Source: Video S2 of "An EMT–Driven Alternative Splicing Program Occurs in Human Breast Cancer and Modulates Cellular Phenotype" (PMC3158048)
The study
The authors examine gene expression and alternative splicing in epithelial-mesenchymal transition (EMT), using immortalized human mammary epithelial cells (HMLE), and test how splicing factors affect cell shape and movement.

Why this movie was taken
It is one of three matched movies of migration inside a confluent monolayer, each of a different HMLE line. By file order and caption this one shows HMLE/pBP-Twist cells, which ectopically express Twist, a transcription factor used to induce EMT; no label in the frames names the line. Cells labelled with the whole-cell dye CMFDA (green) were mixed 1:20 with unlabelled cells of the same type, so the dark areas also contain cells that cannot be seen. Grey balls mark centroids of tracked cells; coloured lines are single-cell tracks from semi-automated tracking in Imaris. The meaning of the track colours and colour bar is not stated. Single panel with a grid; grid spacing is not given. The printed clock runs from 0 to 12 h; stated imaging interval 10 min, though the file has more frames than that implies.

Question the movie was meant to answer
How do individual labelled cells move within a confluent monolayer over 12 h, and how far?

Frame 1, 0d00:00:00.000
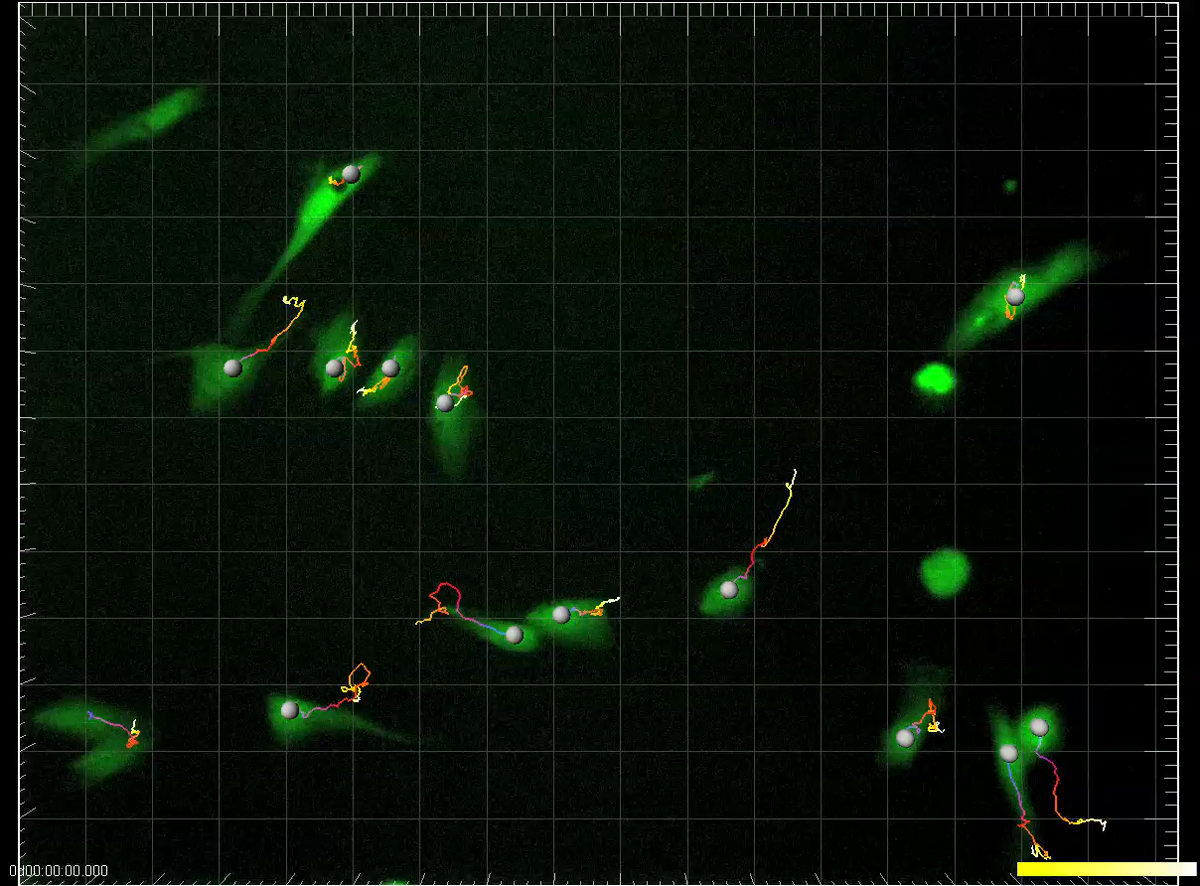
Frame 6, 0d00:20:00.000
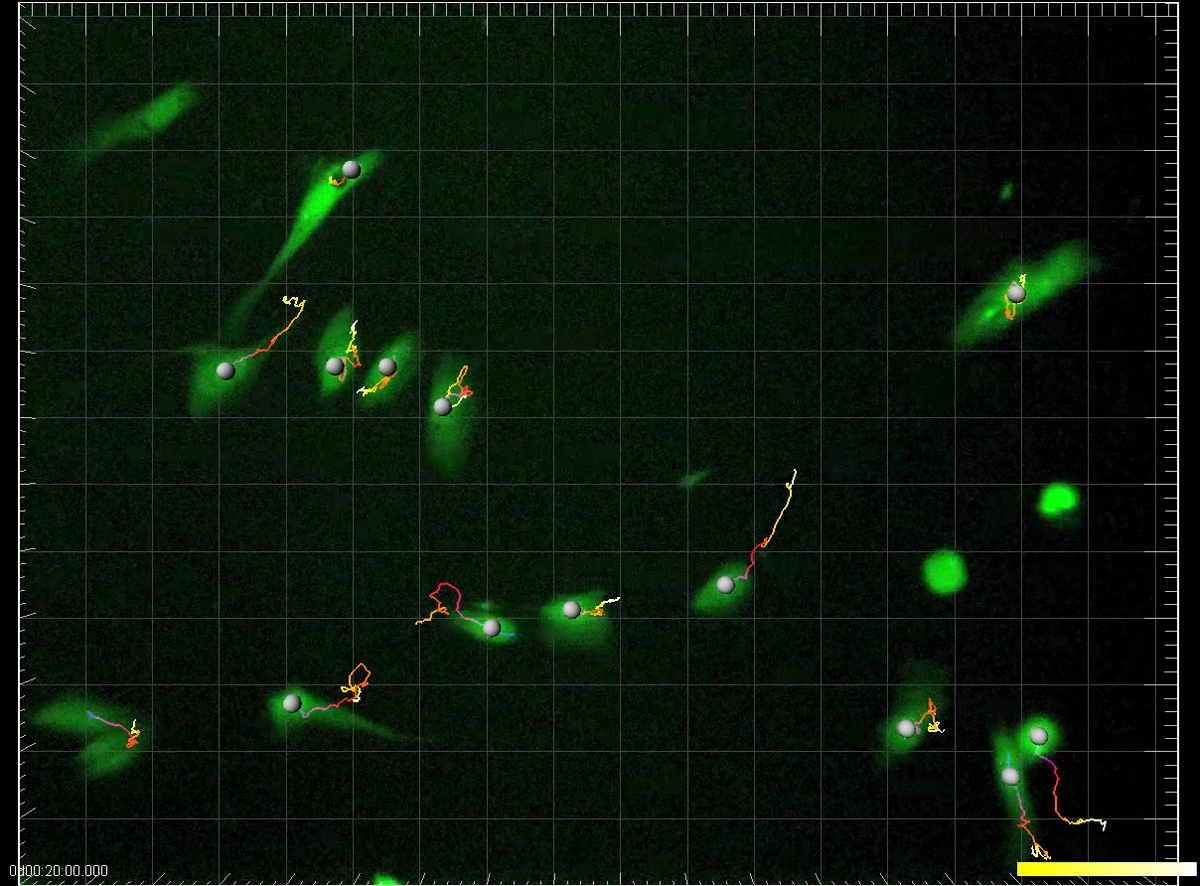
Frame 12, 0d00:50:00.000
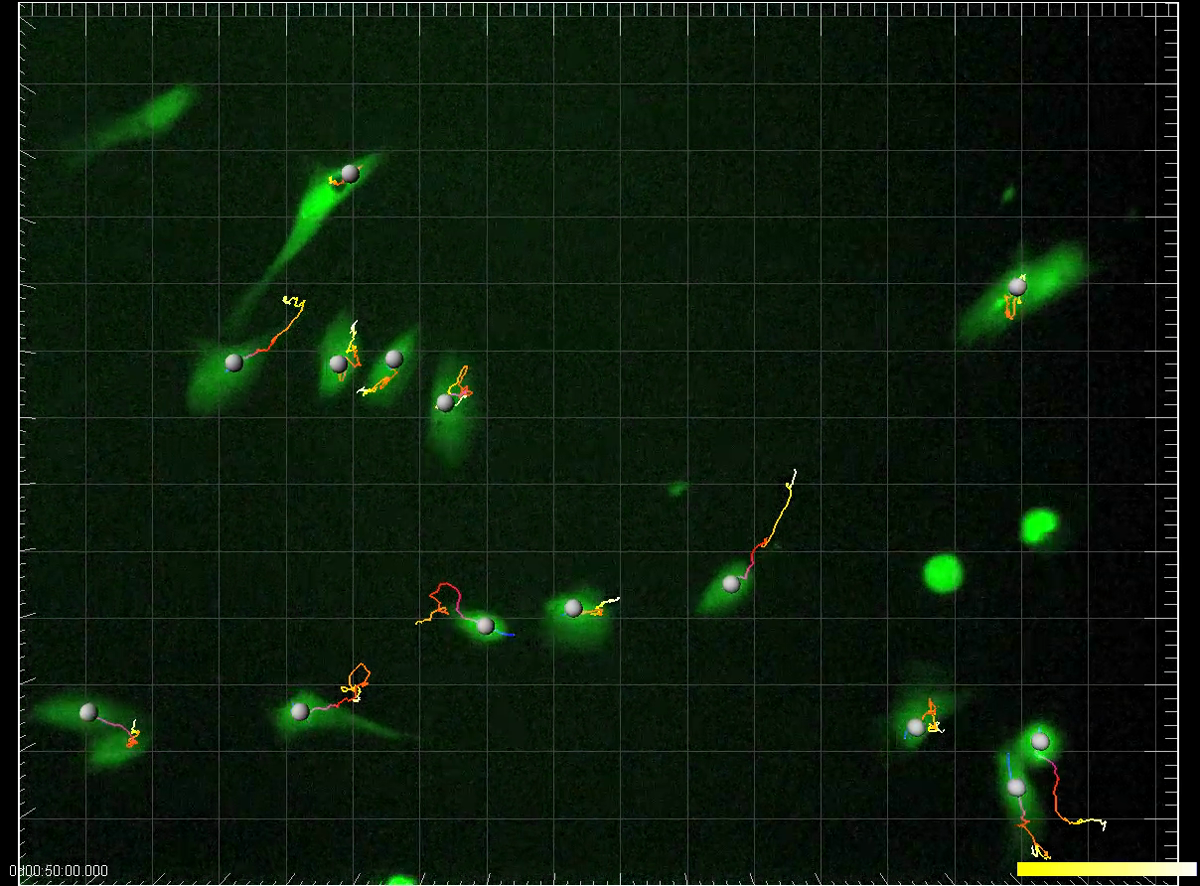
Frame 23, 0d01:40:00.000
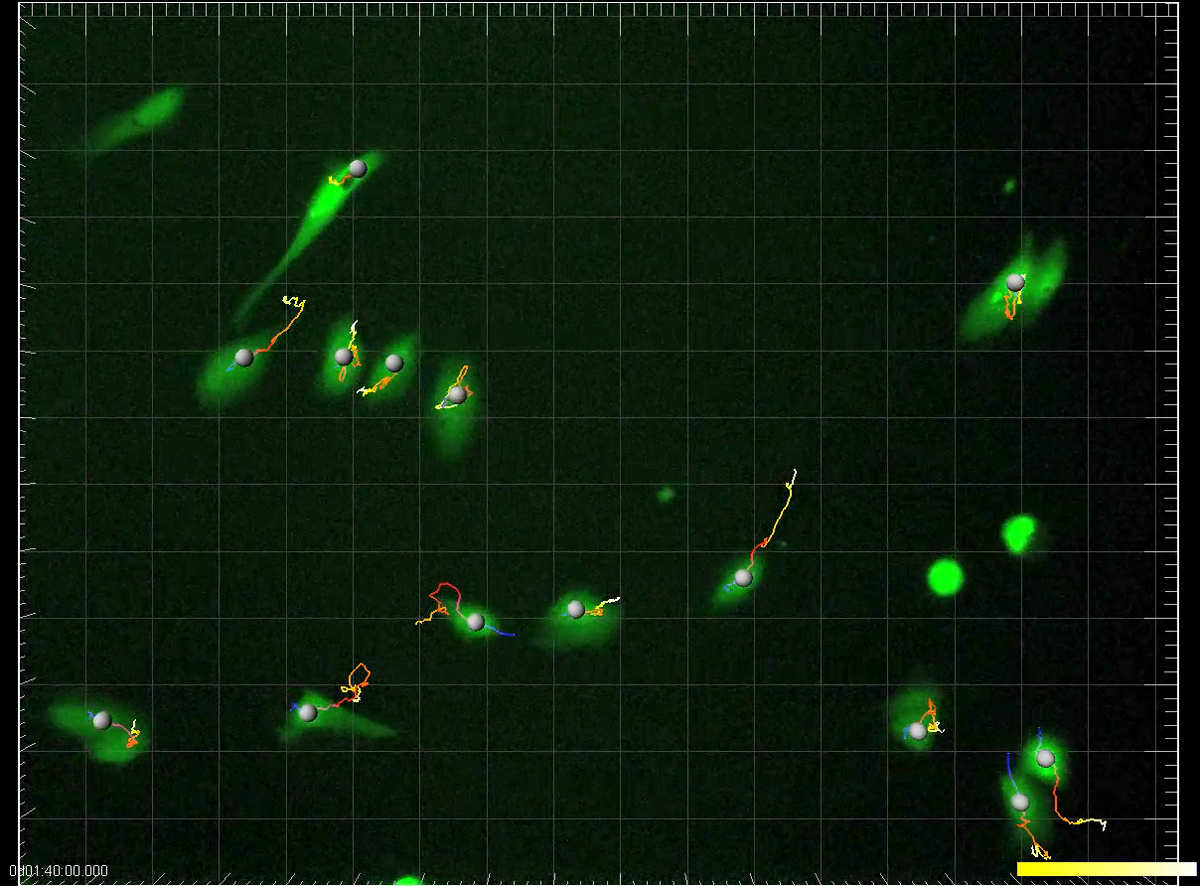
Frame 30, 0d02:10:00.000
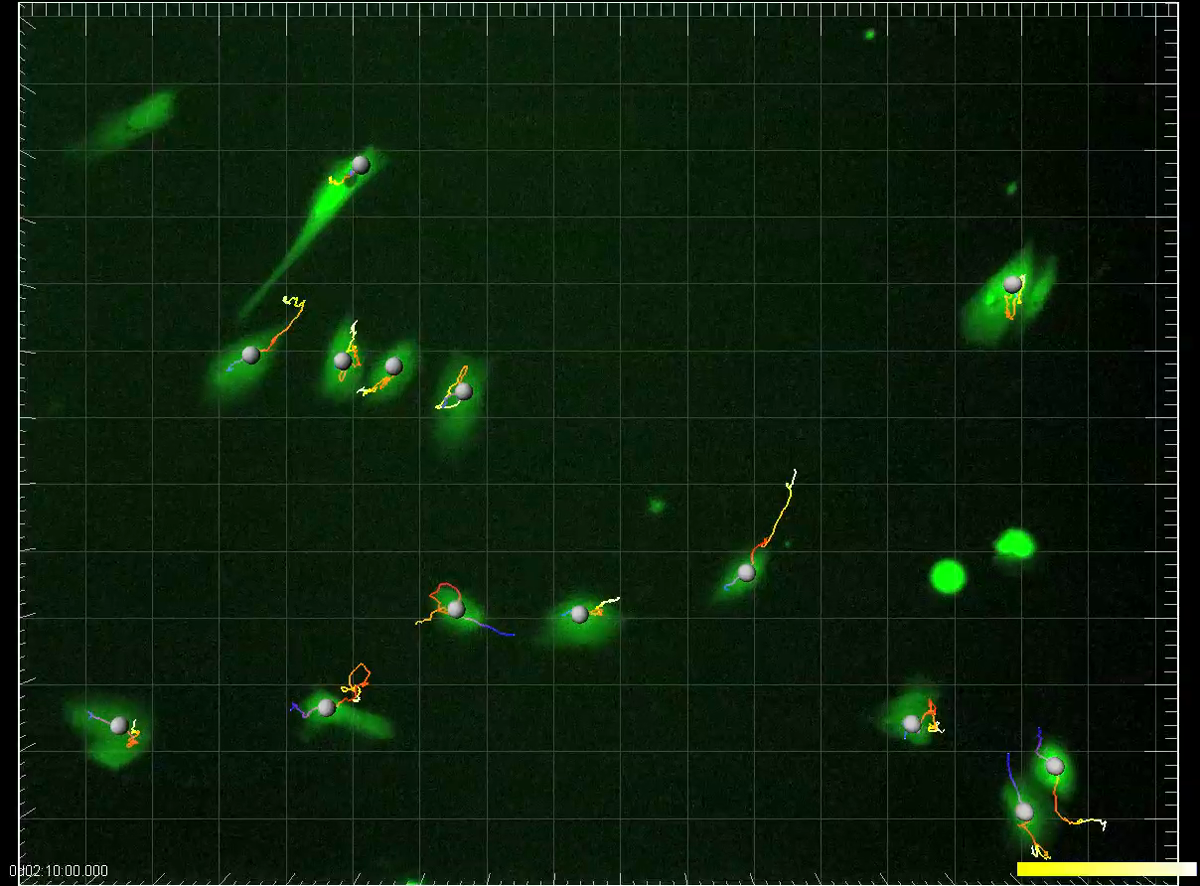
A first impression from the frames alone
Round cell lobes, pinches into two bodies, then recovers as one mesenchymal spindle. The cell tightens over the first 50 min, stays round beyond 5 h, and breaks into a row of lobes by 5:20. It resolves into two bodies at about 5:30-6:10, loses the neck by about 8:00, and ends as one smooth tapered spindle. Such a long rounded phase is longer than a usual mitosis. Furrow regression giving a binucleate cell would be notable in an EMT line. Blebbing during re-attachment, recovery from near-death, or two overlapping daughters would give a similar sequence.

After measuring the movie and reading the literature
Cell stays round for hours, then pinches
One cell of the Twist-expressing line stays round for over five hours, pinches into two nearly equal bodies with a neck for about an hour and a half, and then looks like a single spindle-shaped cell; the dye cannot show whether that spindle is one cell or two daughters lying together.

What cannot be tested comes first. These movies have no nuclear, chromosome or membrane label, and I measured no ordinary division in the same line, so mitosis, its delay and binucleation are inferences from shape in one cell.

The sequence itself is real, in 1 of about 18 labelled objects in Video S2. The cell is round at the start, shrinks until about 1h50 and keeps a smooth outline of steady area until just after five hours. At clock 5:20 it is a short row of lobes; ten minutes later it is two bodies with about 54-56% and 44-46% of the green signal. The neck is narrowest near 5:47, can still be seen at about 7:10 and has gone by 7:30. One connected object remains for four and a half hours and ends as a long taper.

A delayed mitosis fits best, at about 65%. At equal threshold the round body covers 1234-1256 px, against 1139-1346 px in three dividing cells of Video S3, or slightly below that range after grid correction. Two of those three are round for about 40-50 min; the third is already round at the start and splits at 1:10. The S2 cell takes at least 5h10. S3 is a different line, so this is a rough clock. Roundness alone is not mitosis: the lobed neighbour stays compact for 12 h and never divides. A re-attaching cell remains possible.

Furrow regression to a binucleate cell is not shown. In 2 of 3 S3 divisions the neck also disappears after splitting; only 1 of 3 showed later separation. Whole-cell dye cannot separate overlapped sisters from a fused cell, and the bright neighbour covers part of the critical interval. Lack of separation for 4.5 h favours regression, while the shallow late dip is compatible with either reading. The S3 necks were shallower than the S2 neck, so the controls match only in part. The dye total falls to 73%, at the low end of nine other cells (70-89%); this does not count cells.

The source paper analyses migration only. The cell is visible without comment in Fig. 6B; Fig. S8A shows apparent metaphase plates in the Twist culture. The nearest opened paper is a commentary, PMC12042499, which reports slow mitosis and failed cytokinesis after EMT in other systems; the primary papers could not be opened. My limited search found no report of this sequence in HMLE-Twist cells.

Seen: a long round phase, a pinch and a final spindle in one cell. Untested: chromosomes, nuclei, membranes and any role of Twist.

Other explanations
Furrow regression giving one binucleate cell (about 27%). For: neck lost between about 7:10 and 7:30, one connected outline to 12:00 in 1 of 1 cell. Against: nuclei and membranes unseen; normal daughters in S3 also lose their boundary; key interval partly covered by the bright neighbour; a late shallow dip could mark two bodies. | Non-mitotic rounded cell that re-attaches with blebbing (about 23%). For: long round phase; three lobes at 5:20; faint fan-shaped sheet at the upper end from 5:20; no same-line control for mitotic length. Against: two nearly equal bodies with a neck for about 1h40, mitosis-like size, cells seeded overnight and imaged about 24 h later. | Recovery from near-death (about 12%). For: of two bright untracked round bodies here, one (the lobed neighbour) never divides or spreads in 12 h, so roundness alone does not mean mitosis. Against: smooth outline, no fragments, most dye kept. | Pure artefact of overlap with the neighbour: rejected, because the two bodies are present from 5:30 to about 6:00 while the neighbour is clearly separate.

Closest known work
PMC12042499 (opened in passages), a commentary: EMT-derived tumour-model cells show prolonged mitosis duration; EMT cells overriding TGF-beta arrest become aneuploid by cytokinesis failure; Twist1 gives nuclear and mitotic aberrations in colorectal cancer. Same: EMT with slow or faulty mitosis. What is left as new: only one suggestive example in a HMLE-Twist monolayer, without a chromosome marker. The primary papers behind it, Comaills 2016 (PMC5320932) and Perelli 2025 (PMC13537484), were tried but are not in the open collection and were not read. PMC7539203 (abstract; word search of the text for cytokinesis and mitotic duration gave no match): EMT strengthens mitotic rounding in breast epithelial cells; force, not duration or failed cleavage. Abstract or opening only: PMC5125678 (TGF-beta and binucleation in hepatocytes), PMC5823655 (delayed abscission in non-adherent fibroblasts), PMC6880427 (prolonged mitosis can end in division, death or slippage).

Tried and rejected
Dye conservation as a test of one versus two cells: both predict it, and the round phase is saturated. Neck ratios for frames 83-96: discarded because the bright neighbour or its mask cuts the target (totals of 27-185k). Neck refilling as proof of fusion: rejected, because it also happens in S3 divisions; S3 values are rough, since overlay balls were filled in before measuring, S3 cell 2 gave only a shallow neck (0.79-0.80), and from frame 55 S3 cell 1 is joined to a neighbouring cell. Late dip as proof of two daughters: too shallow. Timing by frame count: replaced by the printed clock. Mitotic counts between Fig. S8A panels: not scored, one still per line and unequal visibility. Correction on re-check: an earlier draft gave 78-91% for dye kept by other cells; a check gives 70-89%. The size comparison was also redone at equal threshold.

